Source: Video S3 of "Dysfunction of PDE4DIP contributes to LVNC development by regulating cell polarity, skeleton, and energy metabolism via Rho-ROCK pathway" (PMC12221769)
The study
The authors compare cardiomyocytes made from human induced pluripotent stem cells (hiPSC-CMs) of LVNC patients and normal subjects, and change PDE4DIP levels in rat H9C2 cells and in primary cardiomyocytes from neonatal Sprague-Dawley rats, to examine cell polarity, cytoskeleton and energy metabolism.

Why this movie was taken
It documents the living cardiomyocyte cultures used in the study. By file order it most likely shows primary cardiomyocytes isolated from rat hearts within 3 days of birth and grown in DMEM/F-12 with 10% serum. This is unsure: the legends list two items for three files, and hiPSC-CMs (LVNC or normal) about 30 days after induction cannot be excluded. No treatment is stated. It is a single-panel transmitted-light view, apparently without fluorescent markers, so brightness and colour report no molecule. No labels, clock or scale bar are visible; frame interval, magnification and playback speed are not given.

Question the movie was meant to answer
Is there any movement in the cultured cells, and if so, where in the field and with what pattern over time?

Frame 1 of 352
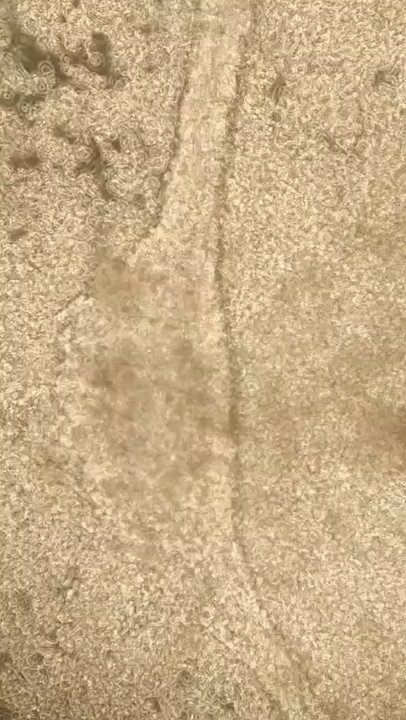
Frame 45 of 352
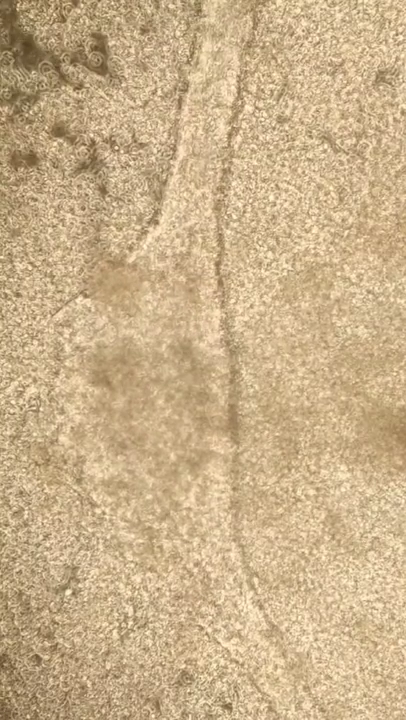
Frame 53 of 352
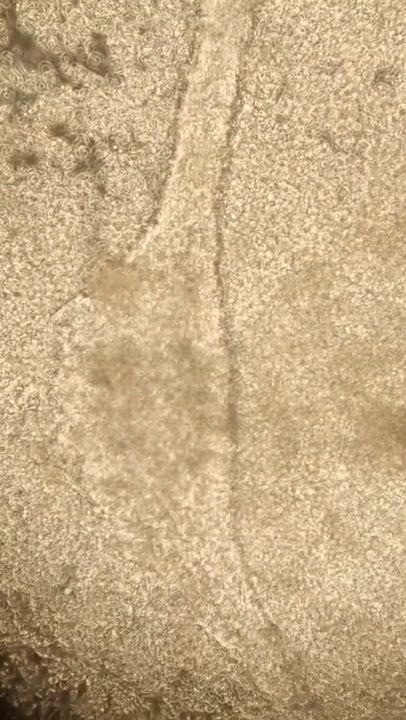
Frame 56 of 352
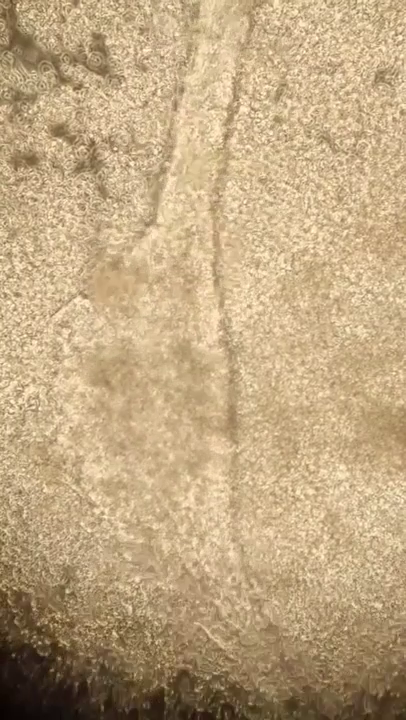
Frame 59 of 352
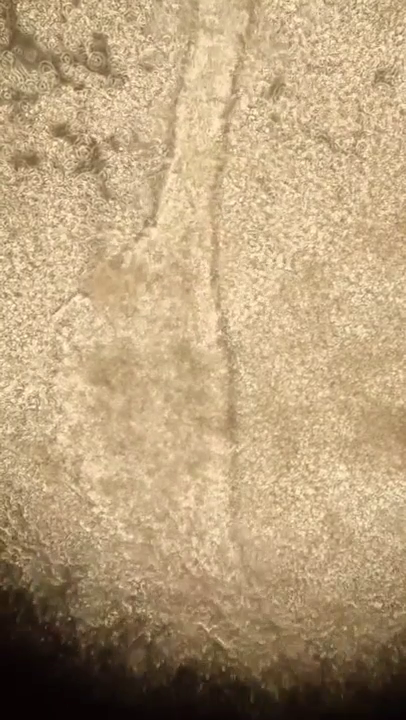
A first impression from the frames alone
The long pause is close to three normal intervals, as if a hidden clock kept running through two missed beats. The peaks of the first two beats are about 60 frames apart. The next recorded onsets, 56 and 243, are 187 frames apart, close to three intervals of about 62. This would fit a pacemaking site that kept firing while two impulses (due near frames 118 and 181) failed to reach or visibly contract the cord. A silent pacemaker that restarted would give an arbitrary pause. The beat times come from the frames; the hidden clock is inferred. One near-integer ratio can occur by chance, and no voltage or calcium was recorded.

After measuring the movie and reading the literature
Long pause near three beats; clock unproven
A strip of cultured heart cells really does stop beating once for about three ordinary beat intervals, with no visible twitch of even one-twentieth of a normal beat when the two missing beats were due, but a single pause followed by irregular beats cannot show whether a hidden clock kept running.

No electrical signal was recorded, and there is one pause, so the hidden clock cannot be tested here; I can only say how well the visible beats fit it.

The pause is real. Onsets fall at frames 56, 243, 264 and 318, and the first beat, under way when filming began, extrapolates to about frame -4. One of four intervals is long: 187 frames, against about 60 before it. Duplicate frames lie on a regular 31-frame grid and the field drifts continuously, with no sign of a splice.

Is it three hidden beats long? By the movie's own single interval it is 3.14, some 8.5 frames too long, and about 29% of arbitrary pauses would come that close to a whole number. The '62-frame interval' of the original reading is the pause divided by three. Of the two later intervals none keeps the count: they are 0.34 and 0.87 of a cycle, so a clock would have had to be reset by the early beat at 264.

I looked for the missing beats. After camera motion was removed, a filter built from two beats returned 0.84 for the one clean beat held out and at most 0.005 in both due windows, within noise. Artificial beats of 10% and 5% warped into the pixels were recovered in four of four trials, about a quarter low. So a beat-shaped twitch of 5% or more would have been seen; a limit near 3% is only inferred. One result leans the other way: motion rises near frames 165-185, overlapping the second due time. It starts earlier, is shared by areas on and off the cord, and goes with a moving shadow at upper left, so I read it as artefact. Stillness cannot separate a silent pacemaker from a fully blocked impulse.

The other movies pull both ways. In mmc3, four of four intervals are steady at 62.1 +/- 1.1 frames, and three such cycles match this pause to 0.6 frame. This is the best evidence for a clock, but it is another field of unknown relation, compared after the fact. In mmc2, one of three intervals is long, about 1.4 cycles. No movie of the two repeats a whole-multiple pause.

I favour ordinary irregular beating with a pause and coupled restart (about 65%); exit block is possible (about 20%). The passages, supplement and two figures opened report no beat timing. Long pauses in cultured cardiomyocytes are known, as are multiple intervals in exit block. Long electrical recordings of such cords, with pauses gathered at multiples and firing during them, would support the clock.

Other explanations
1) Exit or conduction block with a clock that keeps firing (the first reader's idea), about 20%. FOR: 187 = 3.01 x the mmc3 period; intervals near multiples are used as the mark of exit block; a narrow cord is a plausible place for block (inference). AGAINST: 8.5 frames off the movie's own interval, while mmc3 cycles vary by about 1.1 frames; beats 264 and 318 fall at phases 0.35 and 0.22, so the clock must have been reset at once. Untested: any electrical activity.
2) Firing went on but contraction was very weak inside the field, under 5%. At most 0.005 of a beat in 2 of 2 due windows against a shown limit of 5%.
3) Two competing pacemakers, with beat 264 from another site, about 10% as a separate account. FOR: beat 264 projects only 0.38 on the template and has a larger vertical component. AGAINST: it starts while beat 243 is still relaxing, which distorts shape; n = 1.
4) Splice or playback artefact, under 3%: regular duplicates, continuous drift.
5) A motion bump near frames 165-185 as the missed second beat: not accepted. It overlaps the due time (frame 181), which counts for the clock, but it starts earlier, rises about equally on and off the cord (1.5 v 1.4 times), peaks upper left (up to 4.9 times a patch's usual level at y 192, x 112), and coincides with darkening there.

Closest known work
Nearest for the plain pause: PMC9541716 (opened in passages), spontaneous murine cardiomyocyte cultures with irregular intervals and one isolated pause of 6.07 s; same kind of event, electrically recorded; the passages read do not test multiples.
Nearest for the multiples: PMC11099791 (opened in passages), dogs with sinus node dysfunction, intervals of 660, 1336 and 2633 ms taken as exit block; same logic, but 24-h ECG with many beats.
PMC6981137 (opened in passages): optical mapping shows exit block, including 2:1, in explanted human sinus node under sodium-channel blockade; there the node was recorded, here not.
PMC13174630 (opened in passages): sinus-node cells near arrest, pauses removed by noise.
PMC8346174 (opened in passages): LMNA-mutant iPSC-CMs with arrhythmias and cessation of firing; other gene, no multiples in the passages read.
PMC6773847 and PMC10915086, opened in passages: nothing on pauses found.
Left as new: only one unproven example of a near-3:1 pause seen by transmitted light in a cultured cord.

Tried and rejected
Whole-region phase correlation, then a 153-patch grid with affine stabilisation; the first grid attempt failed on a library argument. Matched filter with trace and pixel injections. Field-wide search at frames 113-122 and 175-184: the first gives nothing above control (median 1.0 v 0.95-1.25); the second is raised (1.35 v 0.95-1.25), mostly at upper left where shading moved, and is judged an artefact. Coarse grid in mmc2 unclear; a finer grid found 4 beats. Filter lobes near frames 39, 226 and 301 lie about 17 frames before real beats and are side lobes. Ten literature searches returned no paper on whole-multiple pauses in cultured cardiomyocytes; absence from print is not claimed.

